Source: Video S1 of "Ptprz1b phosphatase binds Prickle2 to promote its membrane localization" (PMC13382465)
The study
The authors ask whether the receptor-type tyrosine phosphatase Ptprz1b has a role in planar cell polarity signalling, and in particular whether it affects the core polarity protein Prickle. They use cultured cells and zebrafish, Xenopus and Drosophila.

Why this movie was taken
It is a FRAP (fluorescence recovery after photobleaching) experiment on the apical cortex of cells of the enveloping layer, the outer epithelium of the early zebrafish embryo, at the animal pole at 4 hours post-fertilization. Embryos were injected at the 1-cell stage with mRNA for Drosophila Prickle fused to Dendra2 (green). Left panel: wild type (WT). Right panel: maternal-zygotic ptprz1b mutant (MZ ptprz1b), lacking ptprz1b expression. Five images were taken before bleaching; Dendra2-Prickle in the region was then bleached with a 488 nm laser to below 20% of its starting intensity and followed for 20 min. Confocal single planes, one every 10 s. The printed clock runs from -50 s to 1200 s; negative times are before bleaching. Scale bar 10 µm.

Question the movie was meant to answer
How does Dendra2-Prickle fluorescence at the apical cortex behave after bleaching, and does this differ between wild-type and ptprz1b mutant embryos?

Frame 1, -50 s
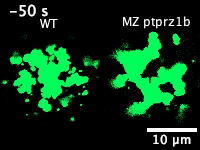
Prickle is a core planar cell polarity protein that works on the cytoplasmic face of the membrane. In other systems, a lipid tail and binding to the transmembrane protein Vangl hold it there, and it gathers into clusters that help stabilise one side of a polarised cell. Each panel shows the apical cortex of the enveloping layer, the flat epithelium covering the blastoderm. Dendra2 reports the injected fly Prickle, not the fish's own protein. Ptprz1b spans the membrane and can remove phosphate from tyrosines. Losing it might change how firmly Prickle is held in clusters, directly or through a partner.

Bleaching will destroy fluorescence but leave the protein in place, so any recovery will require unbleached Prickle to arrive from the cytoplasm or nearby cortex. Fast, full recovery would mean loose binding; a persistent deficit would mean a stably held fraction.

Before bleaching, Prickle is already concentrated in micrometre-scale cortical patches in both genotypes. The wild-type patches are lobed, with small puncta around them, as if small clusters had coalesced; the mutant's form broader, smoother-edged, connected domains. Ptprz1b is therefore not needed for Prickle to accumulate here. The shape difference could reflect expression level or cell-to-cell variation, and the saturated signal prevents comparing amounts.

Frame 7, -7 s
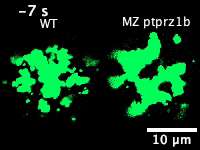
Prickle patches hold together in both genotypes over these 43 seconds: every large domain keeps its place and overall outline, and neither network breaks up or visibly condenses. Only their margins shift. Wild-type lobes change slightly at their edges, and in the mutant a narrow notch between two joined domains nearly fills in. This could be Prickle being added or lost at patch borders, or slight movement of the curved apical surface through the single focal plane, which probably also explains the fluctuating faint peripheral patches.

Patch persistence does not mean that the molecules stay put. A patch keeps its shape if Prickle binds and leaves at equal rates, just as it would if Prickle were locked in place, so Ptprz1b loss could alter exchange without changing what is seen here. The stable pattern is a usable baseline: a later return of signal would mainly reflect exchange into existing patches, provided they remain in place and in focus.

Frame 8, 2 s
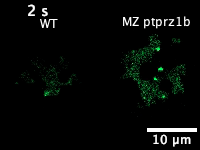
The laser has destroyed most of the Dendra2 fluorescence between these frames, so the sudden darkening reports loss of fluorophore and not Prickle leaving the cortex. The patches themselves are probably still there: nearly all the faint remaining signal lies inside their earlier footprints in both genotypes. From here, Prickle whose Dendra2 went dark still occupies binding sites, and signal can return only as it is exchanged for fluorescent protein.

The mutant domains keep about four times as much residual signal as the wild-type ones. With almost no time for recovery, this more likely reflects a larger starting pool or less complete bleaching than faster exchange, so recovery has to be judged from each panel's own post-bleach level. The bridge that joined the mutant's lower and right-hand domains is almost dark.

A few compact bright puncta stand out within the mutant's former domains, two of them along that bridge, and one weaker spot lies at the lower edge of the wild-type central patch. They may be especially dense Prickle clusters that survived bleaching, or unbleached particles that have just moved into the plane; one frame cannot separate these.

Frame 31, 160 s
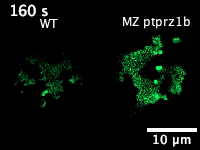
Prickle is exchanging at the apical cortex in both genotypes: over 160 s unbleached Dendra2-Prickle replaces some of the darkened protein, and signal returns mainly within the old patch footprints. The binding sites have therefore outlasted at least some of the molecules occupying them. Signal returns across the breadth of the mutant domains with no clear front moving in from their edges, which favours supply from the cytoplasm over slow spread along the cortex, though fast mixing within patches would look similar. The dark bridge between the lower and right-hand domains lags behind.

The mutant gains far more visible signal, but each genotype has risen about 2.5-fold from its own level in the first seconds after bleaching. The mutant panel is about three times as bright as the wild type at 23 s and about 3.5 times at 160 s. The visible contrast therefore mostly follows the unequal starting levels and is no evidence yet for a larger exchangeable fraction without Ptprz1b.

The mutant's bright puncta persist nearly in place and some enlarge, and the wild-type spot at the lower edge of the central patch also persists and brightens. This argues against passing particles. They are probably dense, long-lived Prickle clusters still gaining protein.

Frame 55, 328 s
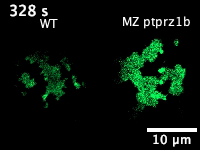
Prickle keeps exchanging on a scale of minutes in both genotypes. The mutant's broad domains brighten gradually and fill in throughout. Free protein should cross a few micrometres of cytoplasm in seconds, so the slow step is probably release of darkened Prickle from its binding sites, although new protein made from the injected mRNA could add some signal.

Wild-type Prickle is still recovering too: its central and lateral patches gain signal to 328 s, although they remain dim. Since 160 s both genotypes have brightened by a similar factor, about 1.5-fold, and the mutant stays about three to three and a half times as bright. Such parallel gains are what unequal starting pools with similar exchange would give, so they do not show that more Prickle is stably held when Ptprz1b is present.

The mutant's dense puncta persist while the cortex around them catches up. The bridge joining the lower and right-hand domains, which bleaching had left almost dark, refills beside two of them, so Prickle-binding sites there also survived. The upper arm narrows where it meets the left domain, so the patches slowly remodel while their molecules turn over, unless slight focal shifts alter their outlines.

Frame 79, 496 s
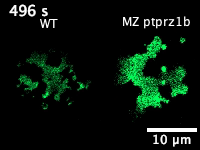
Prickle exchange is slowing in both genotypes but has not stopped in either. From 328 to 496 s total signal rises by about a quarter in wild type and a fifth in the mutant, mainly in its left and lower domains. Wild type stays about three times dimmer, but its proportional gain is at least as large, so the contrast does not show a larger stable fraction there. Slower gain means that much of the readily exchanged Prickle has probably turned over.

The mutant's right-hand domain dims, recovers and dims again within tens of seconds, too quickly to fit the slow exchange seen elsewhere, so the apical surface is probably moving through focus. The bridge beside the puncta fades and returns with it, making its changes weak evidence of remodelling. The small outlying patch near the arm almost vanishes at about 370–390 s and is back by 412 s, another local focus change or brief dip of the membrane.

The dense puncta persist, and one at the upper arm changes from an edge bulge to a distinct round spot, suggesting a cohesive cluster. In wild type, a small patch below the centre becomes a ring lasting over a minute. Prickle may line a small membrane structure or the rim of a cluster; this plane cannot tell which.

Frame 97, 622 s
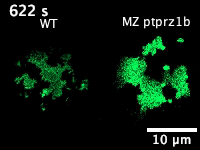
Prickle patches are now visibly changing shape while signal still creeps up, by roughly 10–15% in each genotype since 496 s. In the mutant, the neck joining the upper arm to the left domain thins, parts by about 540 s and is open at 622 s, while the left domain becomes rounder and more compact. Both sides stay bright, so this is probably real remodelling: Prickle lost from a narrow neck, or the underlying membrane and cortex pulling the domains apart. A local dip of the apical surface out of focus remains possible.

The mutant's right-hand domain fills in, but given its earlier focus fluctuations, I would not count this as exchange. Its isolated dense punctum persists, whereas the upper-arm spot loses its round outline and becomes a prong of the arm, weakening my reading of it as a separate cohesive cluster.

Wild-type Prickle remains about three times dimmer but gains in the same proportion. The ring below its centre lasts until about 590 s and by 622 s is only a small crescent, so it was a transient arrangement in this plane. The genotypes differ in brightness more than in the pace of recovery so far.

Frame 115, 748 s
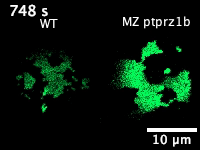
Cortical Prickle is being rearranged as exchange slows, most clearly in the mutant. A thin Prickle-containing strand rejoins the upper arm to the left domain within about 40 s and persists, so the neck either reopens and closes reversibly or had dipped out of focus. Meanwhile the small punctum beside the lower domain draws out into a beaded strand that reaches the right-hand domain, enclosing a Prickle-poor gap.

The mutant's upper arm and the top of the right-hand domain shift toward the lower domain by roughly 1 µm, and the outlying punctum near the arm by nearly 2 µm. The punctum inside the ring of domains moves only about 0.4 µm, and the lower edge hardly moves. This suggests uneven local cortical flow or contraction carrying the patches, although tilting of the apical surface could mimic it. The inner punctum changes shape but stays compact, consistent with a cohesive cluster.

The mutant still gains about 10% in total signal, so its recovery has not reached a plateau. Much of this gain lies beyond the old footprints, where the domains have shifted or spread. Wild-type Prickle shows no net gain in this interval; the former ring below its centre closes into a compact bright patch.

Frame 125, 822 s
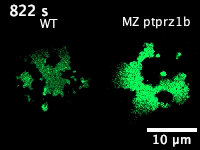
Prickle domains in the mutant keep fusing and separating while their total signal changes little over this interval, so cortical remodelling now outpaces visible exchange. The thin strand joining the upper arm to the left domain thickens into a broad bridge, supporting a neck that opens and closes reversibly. The link between the lower and right-hand domains also fills in; these domains were joined before bleaching, so this partly restores an old connection. Meanwhile the beaded strand loses contact with the right-hand domain by about 780 s and shortens into a small patch, so that connection was transient.

The arm's prong separates by about 800 s as a compact round punctum, which revives my earlier idea of a cohesive cluster there. The isolated punctum also stays compact while shifting nearly 1 µm. Cohesion between Prickle assemblies, combined with cortical movement, could produce this behaviour, although focus changes could alter the thin links.

Wild-type patches broaden, most clearly the upper lobes, so their total signal rises by roughly 15% while their brightness hardly changes. This looks more like spreading or better focus than renewed exchange. Wild type remains about three times dimmer.

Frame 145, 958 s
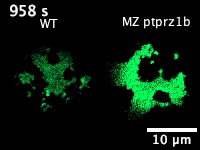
Prickle-rich domains in the mutant go on joining into one network and become denser, with total signal up by about 10% since 822 s. The bridge between upper arm and left domain widens steadily until the two form one continuous band, and the link between lower and right-hand domains also broadens. Before bleaching these domains were already one connected network, so this may partly be unbleached Prickle refilling it; cohesion between assemblies, or cortical movement pressing them together, could add to it.

The isolated punctum offers a smaller example: from about 864 s the lower domain bulges toward it, and by 958 s only a thin spike attached to that domain remains near its position. The cluster may be merging, but it was still compact 10 s earlier, so it could instead have left focus. A new spot near the arm appears only at the end, so its origin is unclear.

In wild type, the compact patch below the centre breaks into dim fragments, while the central patch keeps its shape and shows no clear gain. Recovery therefore looks near its plateau in wild type, whereas the mutant is still slowly brightening.

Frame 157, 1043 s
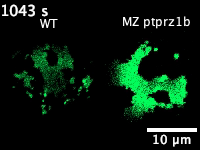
Prickle continues to redistribute within the cortex with no clear net recovery in either genotype. In the mutant, the fused domains stay joined, but their edges remain labile: the tip of the upper arm thins and breaks into small pieces, and the band joining the lower and right-hand domains becomes patchier by 1043 s. Growth of this network was therefore not one-way. Its prong detaches again as a compact punctum, while the far punctum barely moves, supporting long-lived, cohesive clusters.

The spike left by the merging punctum fades by about 990 s, and a bulge then forms near that site, brightening locally at the end. This fits incorporation of the cluster, but loss from focus is still possible. The new spot near the arm vanishes within about 10 s.

In wild type, the lower central patch dims while the upper lobes close around a Prickle-poor gap and faint peripheral fragments appear. Opposite changes at centre and edge suggest that the domed apical surface shifted through the focal plane, so this is weak evidence for Prickle loss.

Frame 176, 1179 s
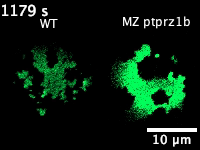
Prickle keeps being rearranged in the cortex, with little further recovery. In the mutant, the bulge I suggested was an incorporated cluster separates by 1064 s as a compact oval body, moves along the band, and attaches near the right-hand domain by about 1095 s. It comes free again at about 1127–1137 s before reattaching. If it is the same cluster, it had docked without dissolving. A cleft from the Prickle-poor gap nearly cuts the lower domain off at about 1053–1085 s, then closes, leaving the gap rounder and enclosed. The frayed upper arm condenses into a dense lobe on a narrowing neck, probably through cohesion or local contraction. The far punctum stays compact until about 1170 s, then fragments by 1179 s: it is either disassembling or leaving focus.

In wild type, the lower central patch regains signal while the upper gap reopens. This reversal supports my focus-shift reading of the earlier dimming.

Near 20 min, the mutant remains about three times as bright. It has been about three to three and a half times as bright ever since the first half-minute, so the contrast is largely one of starting level. Clipping before bleaching hides each panel's recovered fraction, and normalised curves must decide whether Ptprz1b changes it.

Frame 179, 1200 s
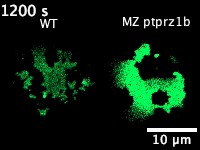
Prickle assemblies in the mutant continue to dock and merge over these last 21 s, too short for much exchange. The oval cluster that reattached near the right-hand domain curves toward it by 1190 s, and by 1200 s the cleft between them has closed, leaving a hook on that domain's tip. This fits cohesion between Prickle assemblies, probably aided by cortical movement, but the hook is seen only at the final time point and the cluster has come free before. The neck joining the upper arm to the left domain thins further but holds.

The far punctum fades in place to a faint, diffuse speckle, while the punctum beside the arm stays compact. That makes a focus shift of the whole surface less likely. The far punctum faded in the same way at about 370–390 s and returned by 412 s, so a local dip of the membrane is at least as likely as disassembly.

Wild-type Prickle shows only small edge changes and remains dim at 20 min. Without Ptprz1b, Prickle regains about three times more visible signal in this pair, but it also started from more after bleaching, and both panels reached half of their own gain after about 5–6 min. With one region per genotype, the movie alone cannot establish weaker binding.

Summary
Prickle is held on the cytoplasmic face of the apical cortex in micrometre-scale patches whose molecules can exchange with an unbleached pool. Before bleaching (-50 to -7 s), both genotypes hold stable patches, lobed in wild type and broader and more connected in the mutant. Bleaching (by 2 s) darkens Dendra2 but probably leaves Prickle in place, since early recovery lies mostly within the old footprints. The mutant panel keeps about four times more signal at 2 s. From then on both brighten roughly in parallel, the mutant about three times as bright throughout, each reaching half of its own gain after about 5–6 min. Wild-type patch brightness levels off near 620 s, though total signal still drifts up as patches spread. The mutant brightens slowly to about 1000 s, partly beyond its old footprints. New synthesis, denser packing and better focus could add to exchange. From about 540 s, the mutant domains also part, rejoin and fuse, partly restoring connections present before bleaching; wild-type patches largely keep their arrangement.

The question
The movie answers this partly. Dendra2-Prickle recovers over minutes in both genotypes, and the mutant regains more visible signal. But each genotype rises by a similar factor, about 2.5-fold by 160 s and about 6- to 7-fold by 20 min from its first seconds after bleaching. The contrast is therefore largely set by unequal levels at the start, from expression, bleaching depth or focus, and is not by itself evidence that Ptprz1b makes Prickle more stably held. Nor does it exclude that: the pre-bleach signal is saturated in both panels, some mutant signal saturates again late, and the darkest signal is probably lost from the display, so recovered fractions cannot be read. In the fly wing, stable protein amounts are taken from curves normalised to pre-bleach levels (PMC6231328); the same, from many embryos at matched expression, is needed here. One possible link is Vangl: Prickle binds preferentially to a tyrosine-phosphorylated form of Vang/Vangl (PMC10381084), but nothing in this movie reports phosphorylation.

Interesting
1. Compact puncta stand out in the mutant from 2 s and some persist for many minutes; a spot at the lower edge of the wild-type central patch does too. They may be dense Prickle clusters with slow turnover, or vesicles. Confidence: moderate for persistence, low for identity. Test: bleach single puncta, and co-image Vangl and a membrane marker.

2. Mutant domains separate (622 s) and rejoin into one network (958 s), and a compact cluster repeatedly attaches to and leaves the band before joining the right-hand domain (1064–1200 s). Prickle assemblies may cohere, cortical flow may press them together, or a pre-existing network may be refilling and moving through focus. Confidence: moderate for rearrangement, low for cause or genotype dependence. Test: z-stacks with actin and membrane markers, myosin inhibition, and Prickle lacking self-association or Vangl-binding regions, at matched expression.

3. A Prickle-poor gap of about 5 µm² between the lower and right-hand mutant domains is mostly enclosed from about 660 s and rounded by 1200 s; a similar gap lay between these domains before bleaching. It may be cortex that excludes Prickle, or a dip in the apical surface. Confidence: low. Test: membrane and actin imaging in three dimensions.

